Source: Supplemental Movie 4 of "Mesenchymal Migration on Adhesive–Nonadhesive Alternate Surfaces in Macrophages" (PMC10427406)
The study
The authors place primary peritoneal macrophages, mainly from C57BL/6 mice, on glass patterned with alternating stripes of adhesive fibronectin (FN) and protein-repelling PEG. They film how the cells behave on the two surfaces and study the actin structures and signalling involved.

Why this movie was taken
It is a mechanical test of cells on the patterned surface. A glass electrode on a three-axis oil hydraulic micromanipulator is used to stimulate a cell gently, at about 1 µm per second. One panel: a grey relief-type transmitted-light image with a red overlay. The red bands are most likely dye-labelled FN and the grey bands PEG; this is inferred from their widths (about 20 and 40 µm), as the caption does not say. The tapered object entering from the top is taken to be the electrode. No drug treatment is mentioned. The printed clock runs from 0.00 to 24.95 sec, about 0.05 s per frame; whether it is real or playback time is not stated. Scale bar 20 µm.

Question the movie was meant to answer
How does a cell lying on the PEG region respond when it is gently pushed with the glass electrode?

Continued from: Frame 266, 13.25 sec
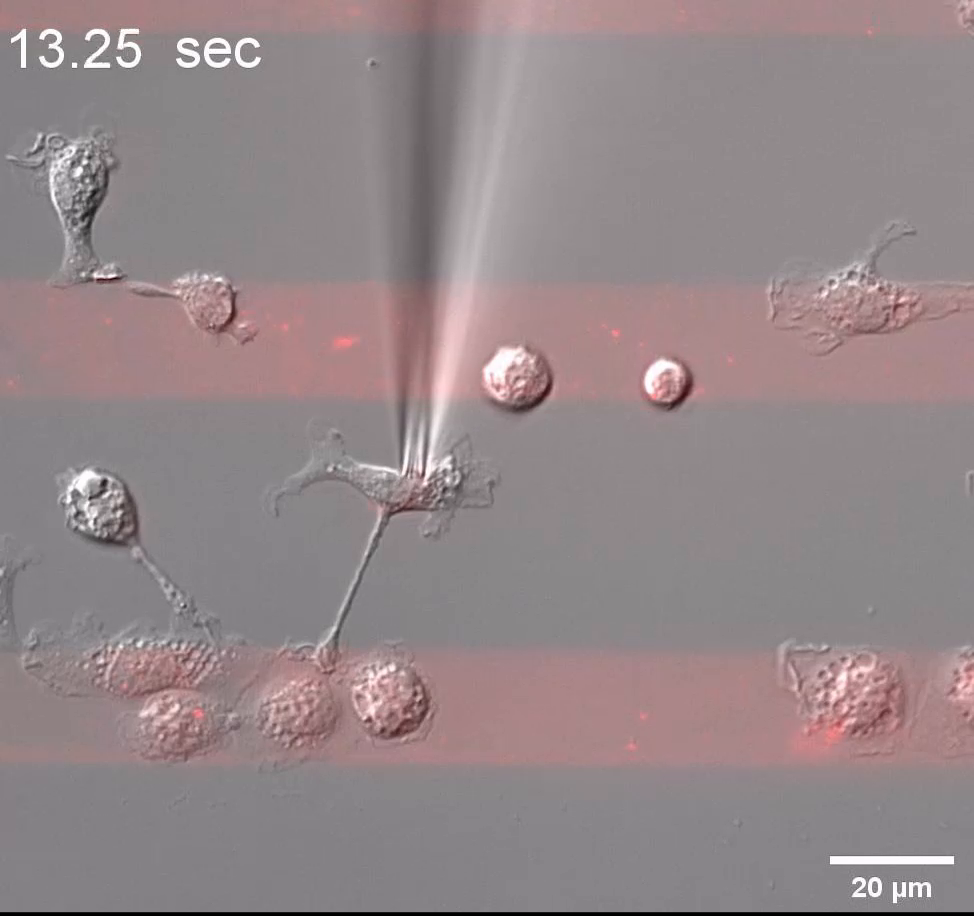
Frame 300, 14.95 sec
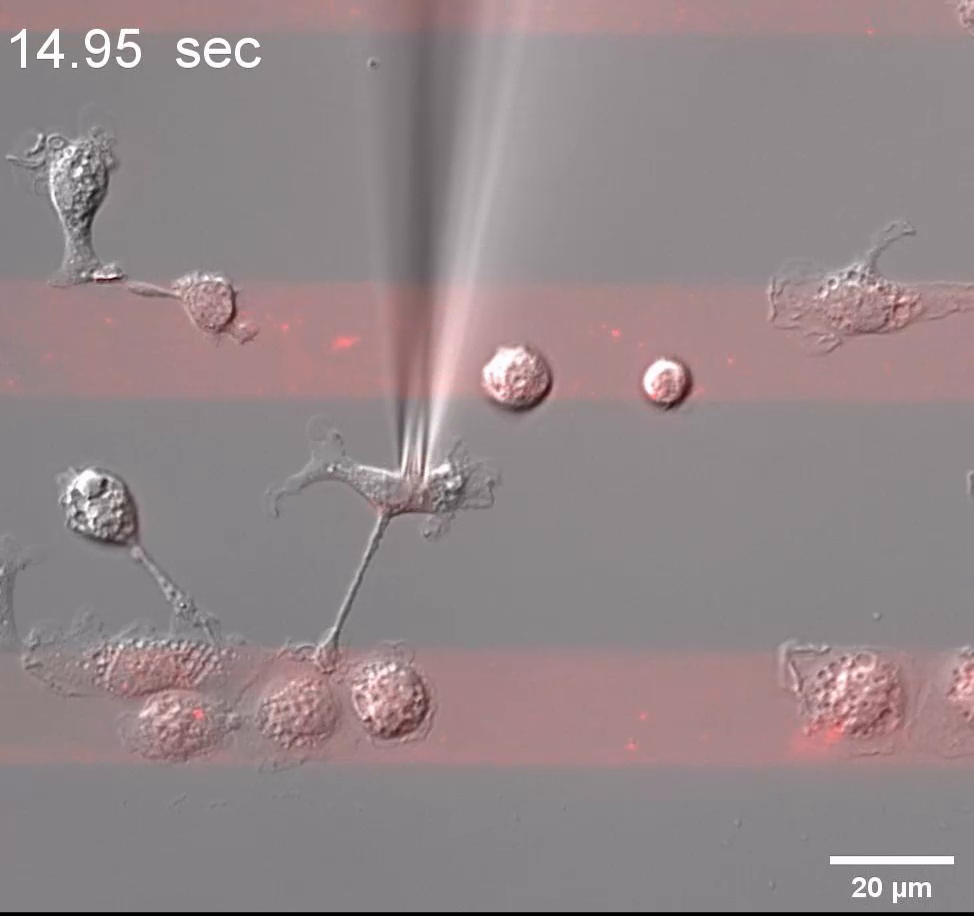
The target macrophage's body is squeezed harder than at any earlier time, and the load is only just starting to come off at 14.95. The glass goes about 2.4 µm deeper, first around 13.4 and again at about 14.2, and the V sharpens into a deep notch with margin rising on both sides, as if membrane and actin cortex were stretched around the tip. The body beneath the glass narrows from roughly 6 to 4 µm. Its far margin loses its inward curve and is pushed out by about 1 µm, and the top of the stalk moves some 0.6 µm toward the foot. The stalk stays straight, without buckling.

Both sheets and the foot move by less than about 0.3 µm, so the middle of the body bows between ends that stay put. This fits some hold of the sheets on PEG, although a soft body could also bend around unattached ends. During the pause at full depth the cell does not slide further. In the last frame the glass has already backed off about 2.5 µm and the notch is opening, with the far margin returning.

The sheet flap beside the tip looks less sharply pointed, so the push may be slackening it. No blebbing or general withdrawal appears, so there is no obvious injury response.

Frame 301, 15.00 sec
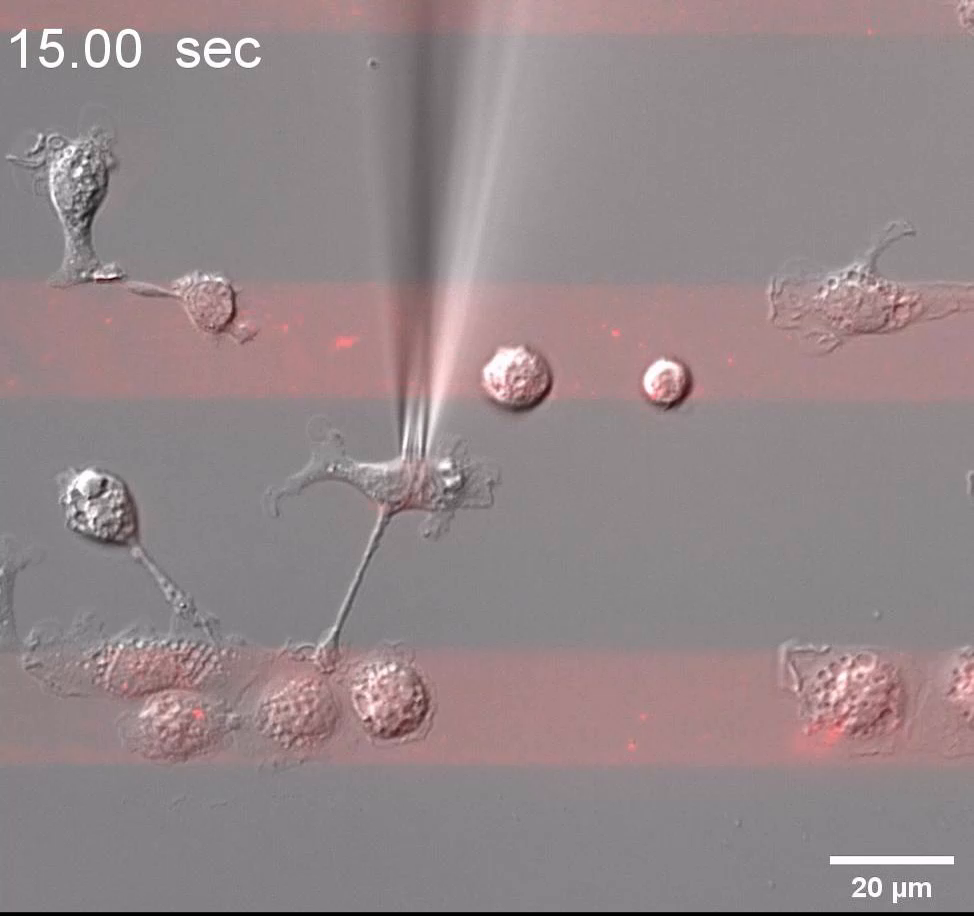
The target macrophage's body springs back as the load comes off. The electrode withdraws about 3.5 µm between these two frames, and what was left of the V-shaped notch is gone: the near margin is almost flat again and the narrowed body has regained its width. The far margin moves back by about half a micrometre and the top of the stalk by about 0.3 µm, so the small displacement of the body's middle reverses together with the dent. The sheets and foot hold their places. Such prompt recovery points to a largely elastic cortex, probably membrane and crosslinked actin.

The margin still meets the tip, and next to it lies about 0.3 µm beyond its position before the push. Elastic recoil alone should not carry it past that line, so weak sticking to the glass is probably helping to draw it out. The recovery still does not separate PEG grip from stalk support.

More than three micrometres in 0.05 clock seconds far exceeds 1 µm per second, so the clock is probably playback time and the recoil may have taken seconds, unless the hand-driven retreat was simply fast.

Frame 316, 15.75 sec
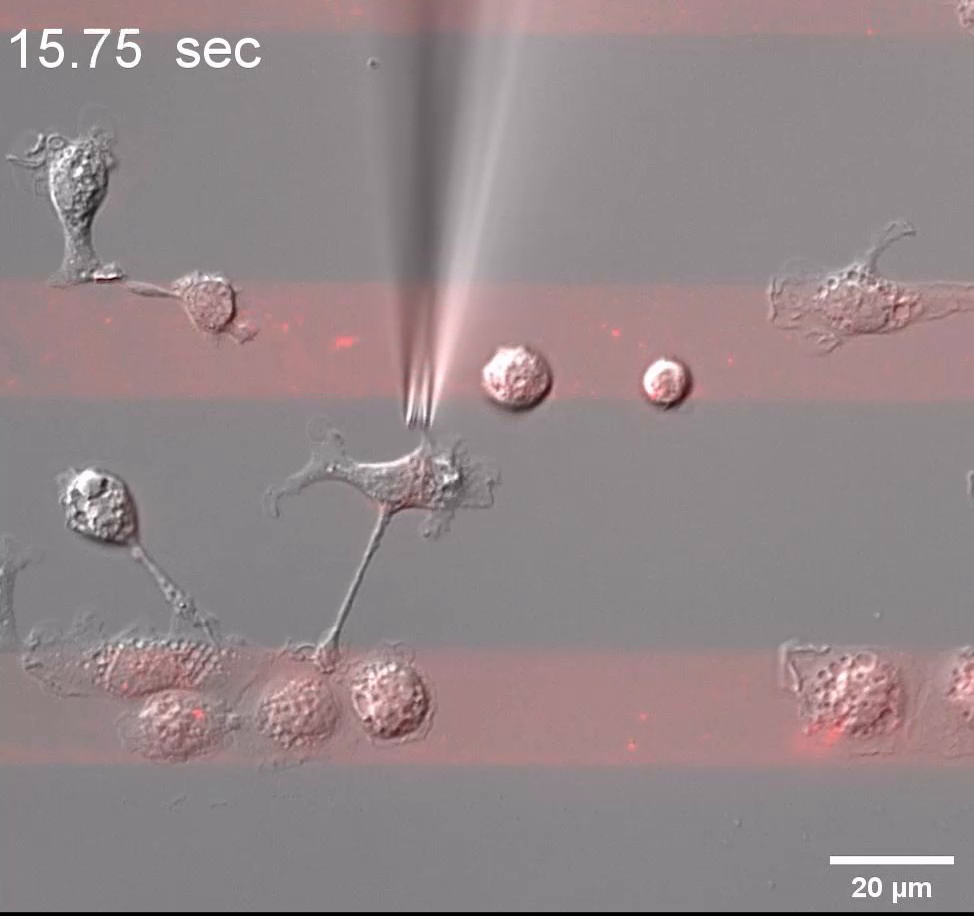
The target macrophage is released from the push and then pulled the other way, because its surface has stuck to the glass. As the electrode backs off about 1 µm more, the near margin is first held up in a peak under the tip, then drops away by roughly 0.8 µm while the granular body and far margin settle by about a quarter of a micrometre. During the pause that follows, the margin beside the former dent rests up to about 1 µm lower than before the push, so the shape has recovered largely but not fully.

The glass then withdraws about 3.4 µm, and the margin rises again into a peak, drawn out into a pale strand that reaches the tip. The granules, the far margin and the top of the stalk all shift 0.2 to 0.3 µm toward the glass, while both sheets and the foot stay still. A ruffle merely being uncovered would not move the body, so the glass is pulling on the cell. The strand is probably membrane with some actin cortex: bare membrane tubes pulled from neurons measure only about 75 nm in radius (PMC3701085), and this one is easy to see.

There is still no blebbing or retraction. The ends hold against the pull as they did against the push, but whether PEG or the stalk provides that hold remains open.

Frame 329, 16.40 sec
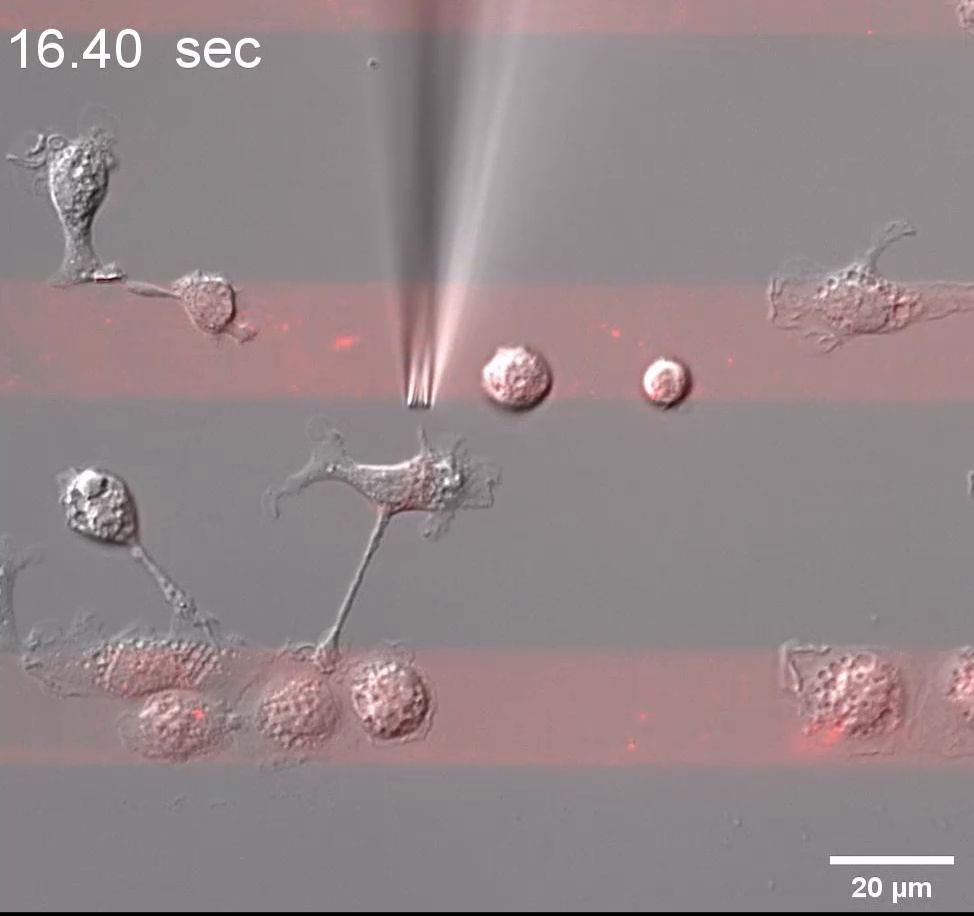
The target macrophage is pulled out into a strand by the departing glass, then lets go and recoils. As the electrode retreats about 2 µm more, the strand lengthens to roughly 4 µm and still reaches the tip. In the next frame a gap opens between them, and the free end bends. Within a few frames the near margin drops by about half a micrometre, and the granular body and far margin settle back by about 0.3 µm. Tension carried by the strand had therefore been lifting the body, which confirms the sticking I suspected at 15.75.

A narrow projection roughly 4 to 5 µm tall remains and sinks only slightly while the glass pauses. A bare membrane tether would probably retract more completely, so the projection is more likely held up by actin. It may be what remains of the ruffled lobe that faced the tip, which has not reappeared now that the glass has uncovered its place.

Both sheets, the straight stalk and foot stay in place, without blebbing. The body's recovery is substantial but incomplete, since the margin next to the projection still lies about 1 µm lower than before the push.

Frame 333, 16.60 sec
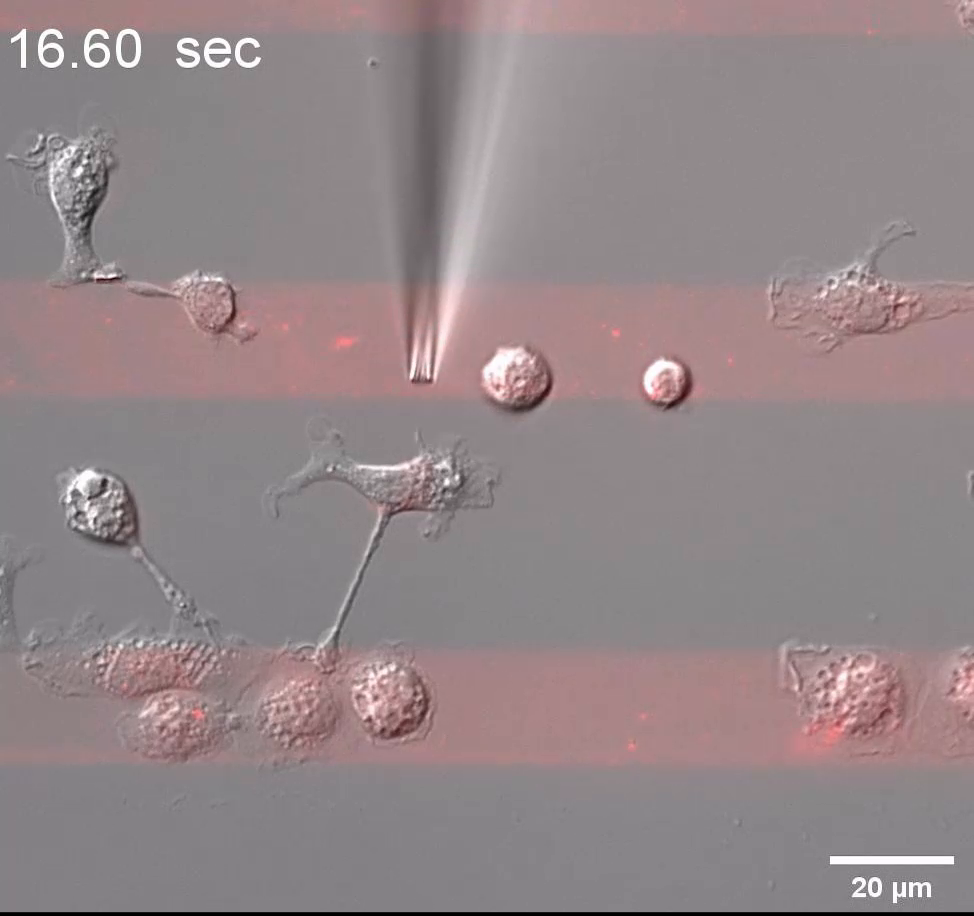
The target macrophage keeps its body in place as the glass leaves, while its newly exposed projection relaxes slightly. The electrode retreats about 4 µm in three successive steps, then pauses over the upper FN stripe, leaving nearly 8 µm between glass and cell. The projection does not follow it. Its end instead tilts toward the far sheet and lowers by roughly half a micrometre, a small change but one that persists over the last two frames.

This argues against any surviving link to the glass, which should have lengthened or pointed at the tip. A thin fold, probably supported by actin, may be slackening after having been drawn up before release. Ordinary ruffling could also tilt it, particularly if more real time passes than the clock shows.

The margin at the base of the projection lowers by a few tenths of a micrometre, as if the drawn-up corner were settling too. The rest of the body, the straight stalk and the foot are unchanged, with no delayed contraction or blebbing.

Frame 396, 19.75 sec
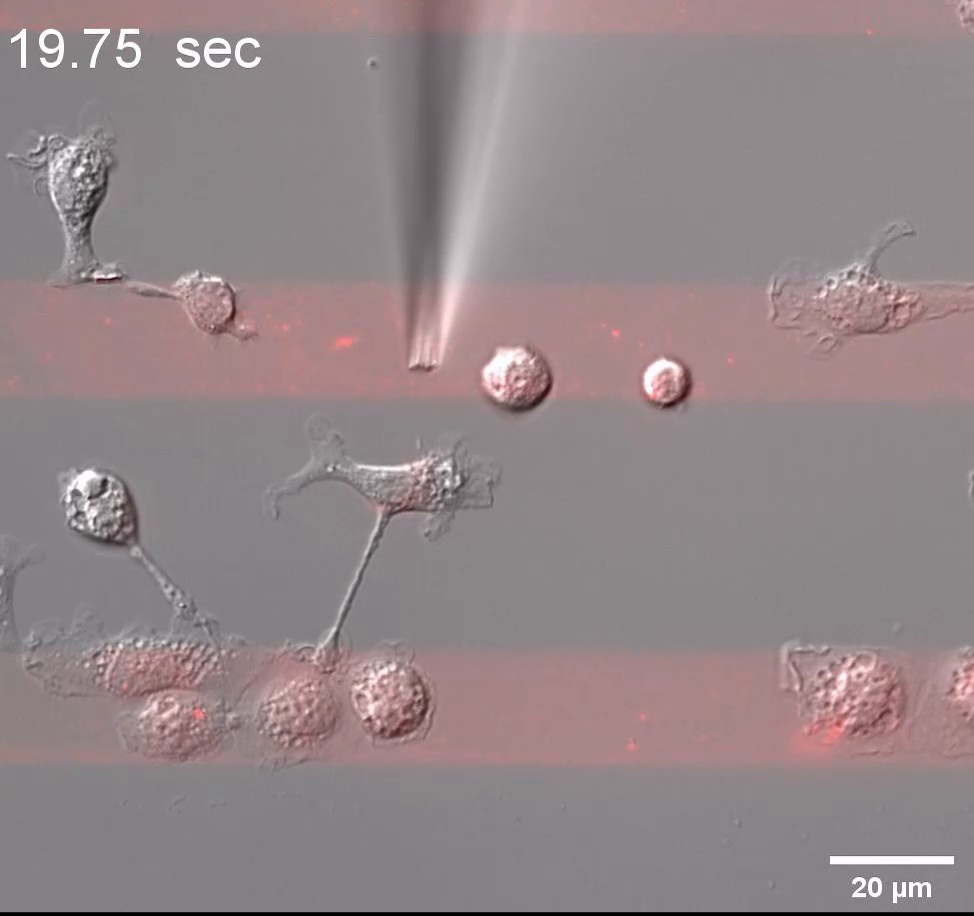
The target macrophage slowly settles at the place where it was touched, while the rest of the cell stays put. The corner facing the former contact lowers by roughly half a micrometre, leaving the near margin flatter than before the push, and the projection there becomes fainter and sinks by about 1 µm. Both ruffled sheets, the straight stalk and the foot keep their places. The electrode is still at first, steps back about 2 µm over the FN stripe and then rests. Its tip also looks less sharp, so it may have been lifted, and it no longer loads the cell.

Because the corner moves with the glass well clear, it is no longer being pushed. Slow relaxation of a cortex that had been dented and then drawn up, probably membrane and crosslinked actin, would explain it; so would active pulling by myosin or ordinary ruffling. The absence of blebbing or general contraction fits a deformation tolerated without damage. A calcium response could still be unseen, since shape alone does not report signalling and the real time elapsed is uncertain.

The unmoved stalk and sheets confirm that the cell keeps its anchorage, but not whether PEG or the stalk provides it.

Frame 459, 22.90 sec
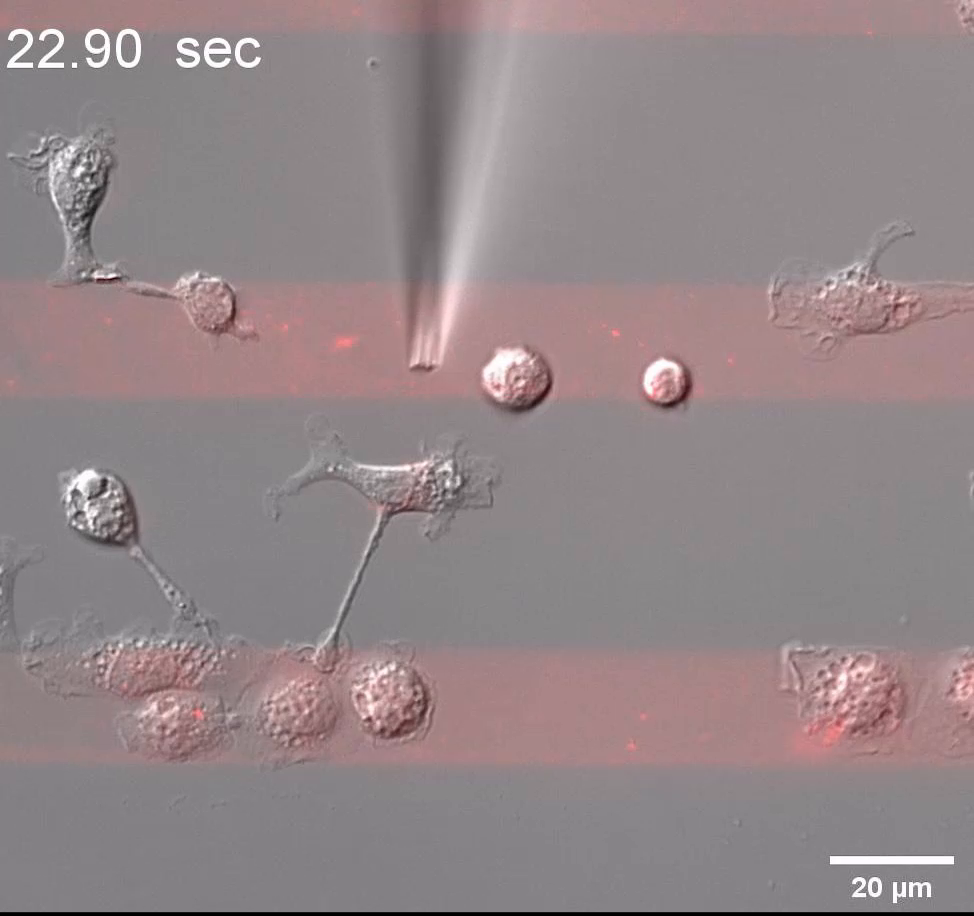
The target macrophage is close to rest, with no delayed reaction in its overall shape. Its granular body, both ruffled sheets, straight stalk and foot on the presumed FN stripe keep their places, while the electrode stands still over the other FN stripe and loads nothing. The near margin, still flatter than before the push, now lowers by no more than about 0.2 µm, so the settling at the contact site is levelling off. No blebbing or general contraction has begun, as a torn cortex or a strong myosin response might have produced.

The projection at the contact site is now hard to make out and roughly half a micrometre lower. The thin fold is probably relaxing into the ruffled margin, though its contrast is weak.

The cell therefore behaves as a soft body that recovers most of its shape at once and the rest slowly or not at all, and that remains anchored after a gentle push. The stillness adds nothing on whether that anchorage lies on PEG or through the stalk.

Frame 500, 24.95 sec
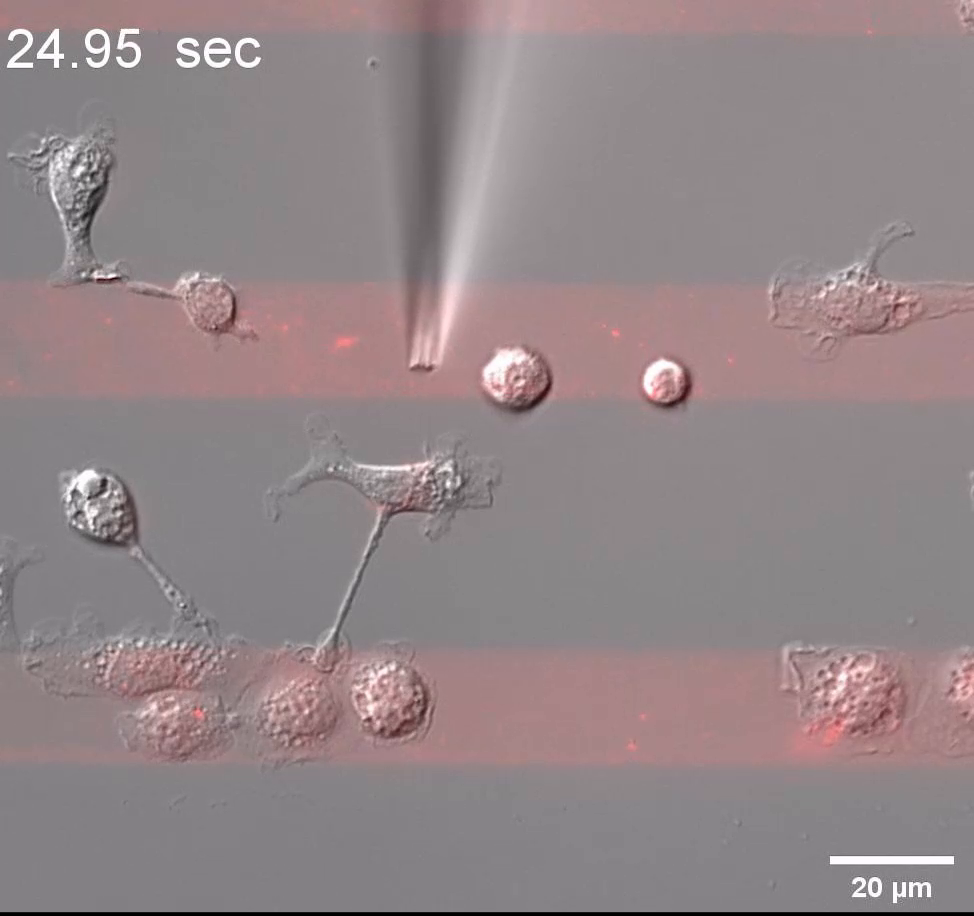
The target macrophage does not visibly change as the movie ends: with the electrode still resting over the FN stripe, its body, ruffled sheets, straight stalk and foot hold their places. No late blebbing, contraction or new protrusion toward the contact site appears, and the corner there has stopped lowering, some 1.5 to 2 µm below its position before the push. The thin lobe that once faced the glass has not regrown.

Over the whole test, the cell on PEG yielded locally and recovered most of its outline, without swinging about its foot or sliding away. The middle of the body gave by about a micrometre under the deepest push and returned. That fits a compliant, partly elastic cortex, probably membrane and crosslinked actin, with a slower viscous or active part that leaves a lasting change where the glass pressed and pulled. The cell is steadied by the FN-anchored stalk, by some hold of the body or sheets on PEG, or by both. The push was too small and brief to tell these apart; a larger sideways push, or cutting the stalk, could.

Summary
The target macrophage places its body and ruffled sheets over PEG, while a straight stalk of about 25 µm ends in a foot on the presumed FN stripe. Actin probably supports the sheets, and its membrane-linked cortex resists indentation.

The cell stays still before loading (0.00–5.00 sec). The glass covers its thin lobe at 7.05 and flattens its near margin at 8.00; the margin rises again by 10.40 and flattens again by 12.00. A firmer push bends it into a V at 13.25. The push is deepest from about 14.20 to 14.90, when the body beneath the glass narrows to roughly 4 µm, its far margin is pushed out by a little over 1 µm in all, and the stalk's top moves about 0.6 to 0.7 µm toward the foot. Withdrawal begins at 14.95, and the dent has largely gone at 15.00.

The surface then sticks to the glass. Retreat draws out a strand roughly 4 µm long and lifts the body by about 0.3 µm (15.75–15.80), until the strand lets go at 15.85 and the body recoils. Recovery is incomplete: the corner facing the glass lies about 1 µm lower at 16.40 than before the push, and 1.5 to 2 µm lower by the end. Sheets, stalk and foot remain anchored throughout.

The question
The movie answers this partly. The cell on PEG responds by denting under the glass, not by detaching, sliding away or swinging about its foot. The body's middle gives by about a micrometre and returns, while both sheets and the foot move less than about 0.3 µm. It also resists a brief pull when it sticks to the retreating glass. No blebbing or general retraction follows, but the contact-side edge ends up reshaped.

This shows a compliant cell that stays in place under a gentle push. Whether it adheres to PEG is unresolved. The push runs nearly along the stalk toward its foot, so a merely taut stalk would slacken rather than resist; the still sheets therefore hint at some hold on PEG. A stiff stalk, or a soft body under little force, could look similar. Force was not measured, the clock's scale is uncertain, and no matching push on an FN cell is shown.

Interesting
1. At least three macrophages keep their bodies over PEG while a process reaches FN. Another movie of the study (Supplemental Movie 3) supports a working anchor: on PEG alone the cells shown stay round up to 330 min, and a cell stretched over PEG by a process to FN at 100 min has come off the stripe and lies at the edge of view at 110 min. These are single examples without a push. Laser-cutting the stalk and repeating the push would separate anchorage from PEG grip.

2. The dent reverses at once, but about 1 µm of lowering remains at 16.40 and more follows with the glass clear; the thin lobe that faced the tip never reappears. I am fairly sure of the reshaping and think the push, the pull or both began it, because it starts at the contact. Slow cortical relaxation, an active response or ordinary ruffling could explain the later part. Verified timestamps, sham approaches, and actin and calcium reporters would test this.

3. The target's body carries faint label, whereas the neighbouring stalked cell on PEG shows little. It may have internalised or carried FN that could help it hold on PEG. Confidence is low, since autofluorescence is possible. Confocal sections, unlabelled-FN controls and surface quenching would locate the label.

